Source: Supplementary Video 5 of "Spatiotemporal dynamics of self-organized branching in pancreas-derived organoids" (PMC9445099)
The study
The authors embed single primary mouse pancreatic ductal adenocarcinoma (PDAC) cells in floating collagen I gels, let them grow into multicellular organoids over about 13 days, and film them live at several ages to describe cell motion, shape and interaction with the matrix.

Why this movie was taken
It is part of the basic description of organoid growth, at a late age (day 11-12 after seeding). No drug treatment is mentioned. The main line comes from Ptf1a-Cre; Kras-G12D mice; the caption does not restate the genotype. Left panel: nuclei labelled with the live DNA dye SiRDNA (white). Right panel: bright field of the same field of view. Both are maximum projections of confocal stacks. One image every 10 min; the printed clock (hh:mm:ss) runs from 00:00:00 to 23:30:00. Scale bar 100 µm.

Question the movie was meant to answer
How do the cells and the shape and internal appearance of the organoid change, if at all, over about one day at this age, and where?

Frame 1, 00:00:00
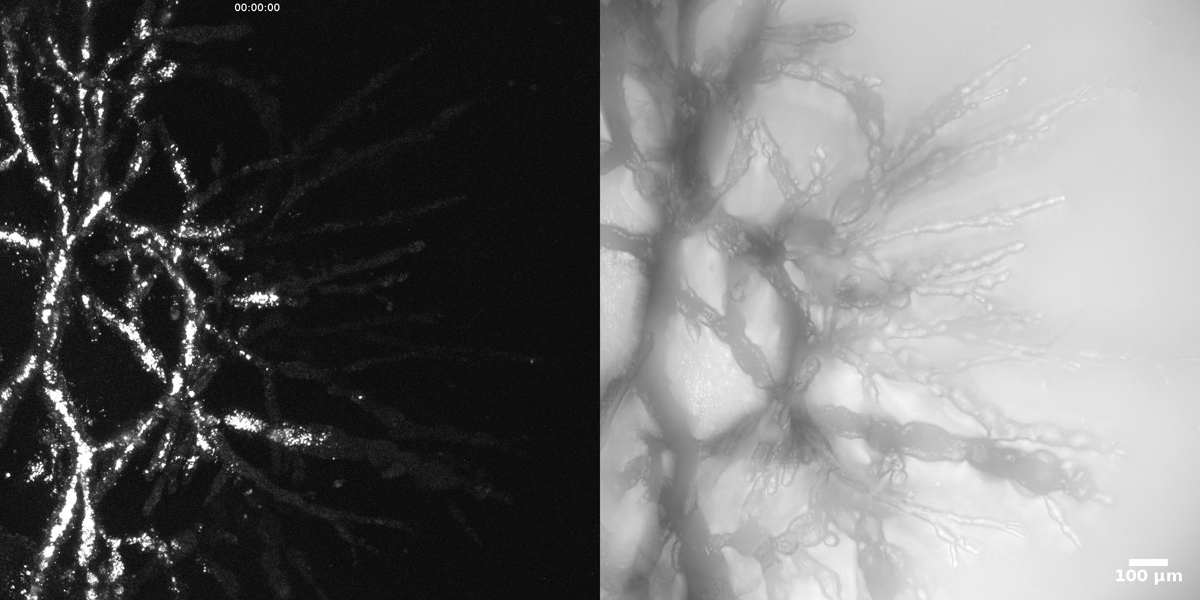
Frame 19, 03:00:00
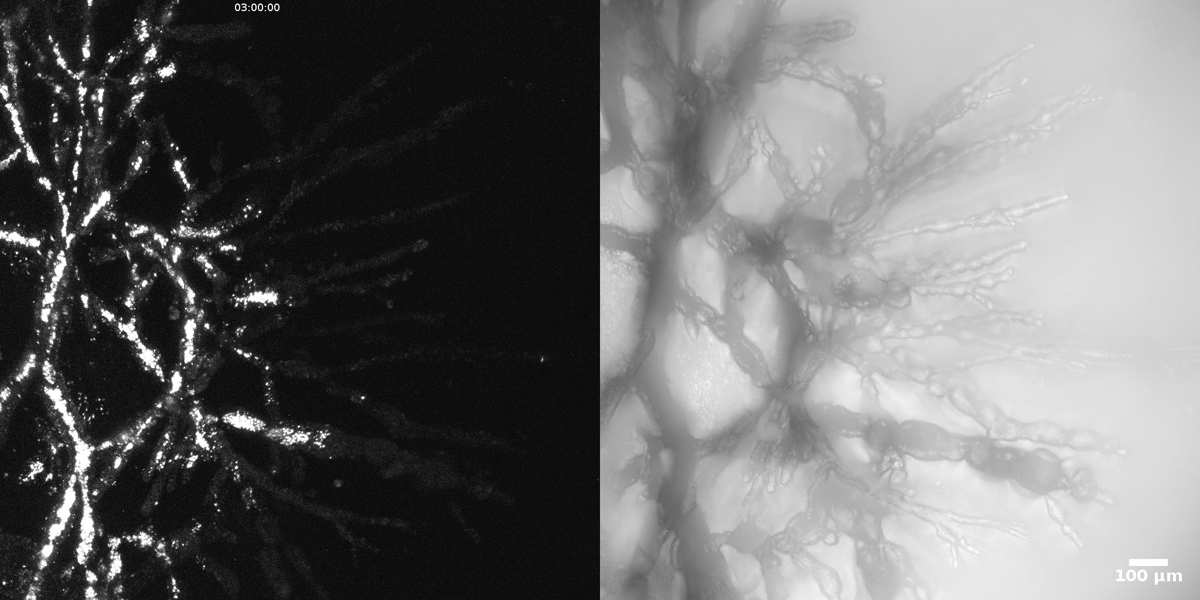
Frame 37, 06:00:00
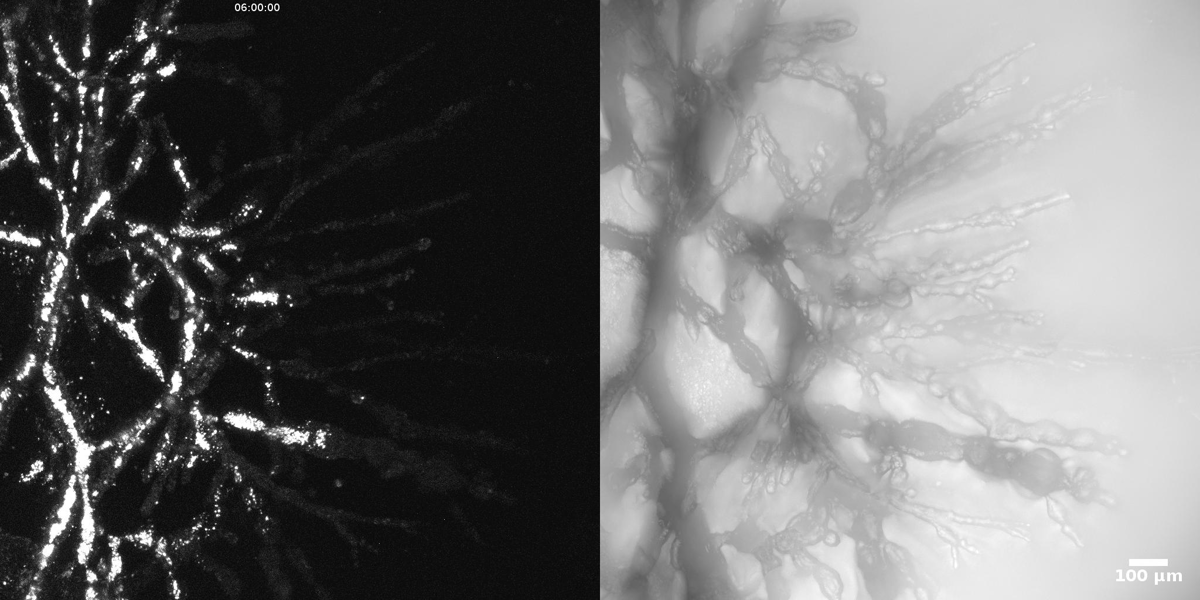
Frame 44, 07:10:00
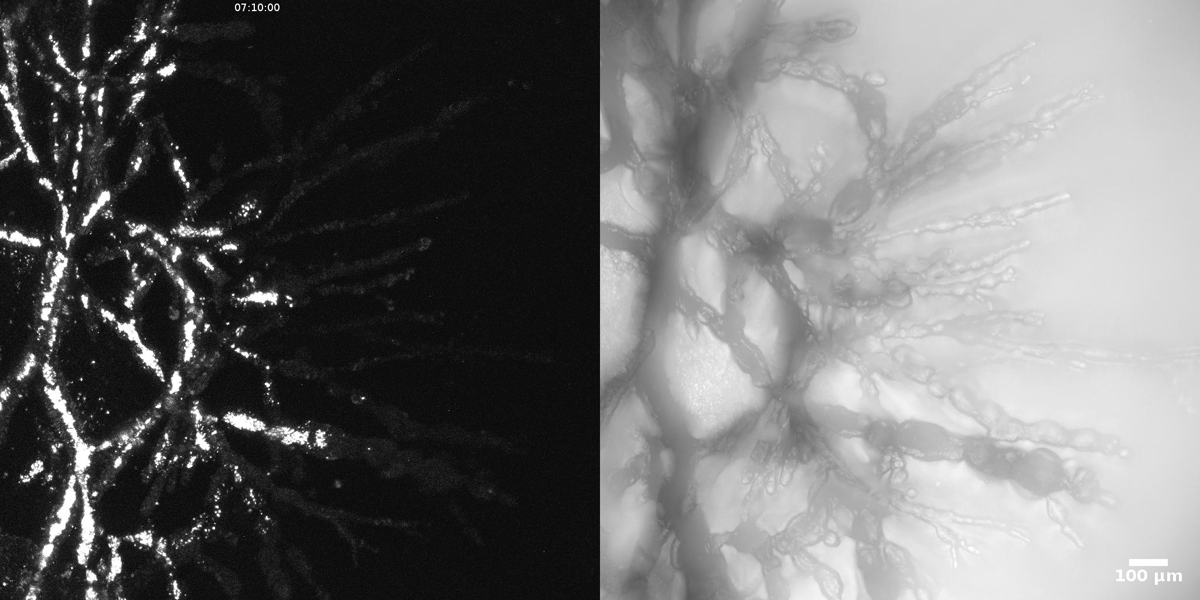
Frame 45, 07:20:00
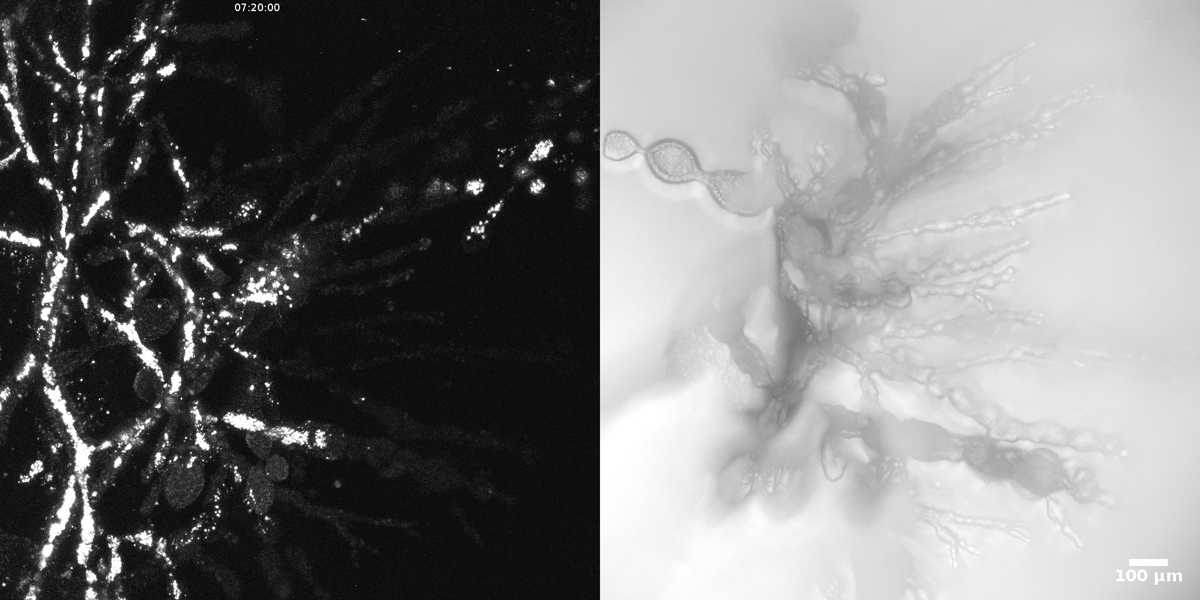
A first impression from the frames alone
Loss of translucency precedes SiRDNA puncta by hours. Seen: these segments become darker and smoother in bright field while their nuclei are still faint, and puncta appear in them later. The outermost swelling darkens with almost no SiRDNA change by the end. Established: dark, poorly translucent segments are linked to lumens made by cell death in these organoids. Inference: darkening may report an earlier step (central crowding, loss of adhesion or polarity, detachment, autophagy or secretion), with DNA condensation downstream. The outermost swelling would then be caught before its puncta, so the order yields a prediction. Thickening and focus could add to the darkening.

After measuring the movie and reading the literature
Tumour organoid branches darken before bright nuclei appear
In one pancreatic tumour organoid, most branch pieces that later fill with clusters of very bright, probably dying nuclei first become less transparent, usually hours earlier, but branches that do not fill darken too, so darkening is only a moderate guide to what fills next.

What decides the cause could not be tested here: there is no caspase signal, no branch height and no second organoid with both channels usable. What follows is one organoid.

At this age solid branches turn into tubes. In this movie they lose transparency, and clusters of very bright SiRDNA signal fill their centres. The reported order holds in most places. In nine of nine discs that gained puncta, darkening was detected first. With both signals scaled to their own change, it leads in 29 of 34 tiles, at 7.8 against 14.9 h; absolute thresholds give lags of 1.5-9 h, and the harshest pair gives no lead, 19 against 21. Gel and position are steady. Width in the plane grows 3-32% against 68-130% for light loss.

Two parts of the first account fail. The outer swelling does begin to fill, from its base at about 13 h; only its outer end stays clear. And darkening is not a finished stage before puncta: segments are dark from frame 1 and nearly all of the lower branch darkens together, including parts already punctate, while puncta spread from base to tip. A common ramp crossed by a moving front makes long lags in outer parts unavoidable, so the long lags say little about mechanism.

The shorter lag is more informative. Darkening speeds up locally in the three hours before puncta, 4.0 against 1.5 in clean tiles at the same clock times; the rise exceeds control in 14 of 19 tiles, shuffled p = 0.006. Recent darkening predicts filling within five hours moderately (AUC 0.73, 0.61-0.82), also far from existing puncta, though from seven events. Against this, there is no prediction within the top or bottom-left branches, total early darkening does not mark tiles that ever fill, and 9 of 14 never-punctate tiles darkened.

I read this as broad thickening or compaction plus a local loss of light tied to central cell death (inference, about 0.6). Whether the local part precedes death or only precedes dye brightening is open.

Figs 1, 2, 3 and S3 of the source show bright field, clusters, extrusion and lumens but not this timing. The laboratory's later paper already describes branch cores darkening, then cavitating, with correlated caspase-positive death (PMC11269295). What remains is the order and a roughly three-hour local lead, in one organoid. Caspase reporter, calibrated transmitted light and branch height across many organoids would settle it.

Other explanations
1. A distinct pre-death state of central cells (first reader). For: acceleration precedes puncta, 14 of 19 above time-matched control; recent rate predicts imminent filling, AUC 0.73, also away from existing puncta (0.74, only 7 events). Against: early darkening does not predict which tiles ever fill (0.46-0.54); 9 of 14 never-punctate tiles darkened by more than 0.02, and 4 of 13 discs darkened with no puncta, though filming may have stopped too early; no prediction within top or bottom-left branches. About 0.2; not exclusive of the best reading.
2. Detection delay: cells are already dying when light is lost, but SiRDNA brightens or crosses threshold later. For: lead shrinks to 1.5 h and 19 vs 21 under the harshest thresholds; a lead near 3 h could be dye delay. Against: median DNA in the far upper swelling stays at 20-22 to 16 h while light loss rises 0.061 to 0.095. About 0.15 as main cause; not separable from rival 1 without a caspase reporter.
3. Thickening alone. In-plane width too small, and it would not by itself time the local acceleration; growth in height not excluded.
4. Drift, lamp or focus. Drift and lamp rejected; a focus shift is unlikely in a maximum projection (inference), not tested directly.
5. Dye loading front. Movie 4 brightens generally along branches; here faint nuclei stay nearly constant until puncta come. Unlikely, not excluded.

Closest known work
PMC11269295 (opened; its images not seen), same laboratory and organoids. Same: its Fig. 1B legend describes the branch core 'progressively becoming darker and eventually giving rise to a cavity', and its text says 'the darkening was correlated with multiple cell death events', largely in place, by caspase reporter; central cells can be shuttled along the lumen. Left as new: which signal leads, by how many hours, the local acceleration about 3 h before bright DNA, and the base-to-tip spread, in one organoid. I did not find those in the passages read.
PMC9445099 (source, opened): thickening, lumen formation, extrusion and apoptosis; no such timing found.
PMC12176653 (opened by keyword): nothing relevant found.
PMC5962532, PMC10509460 (abstracts only): SiR-DNA can damage DNA, so labelling may contribute to death.
PMC8606131, PMC12486019 (abstracts only): optical measures of viability or treatment response in tumour spheroids.

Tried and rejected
Lamp drift and motion. In-plane widening as full cause. Total early darkening as predictor: fails. My first conclusion that darkening does not predict filling was too broad: recent rate does, moderately. Nine threshold pairs tried, one goes against the order. Repeats: Movie 4 saturated; Movie 10 viewed only; Movie 7 patch values uninformative because the organoid moves. DNA-outline width unreliable once puncta appear.

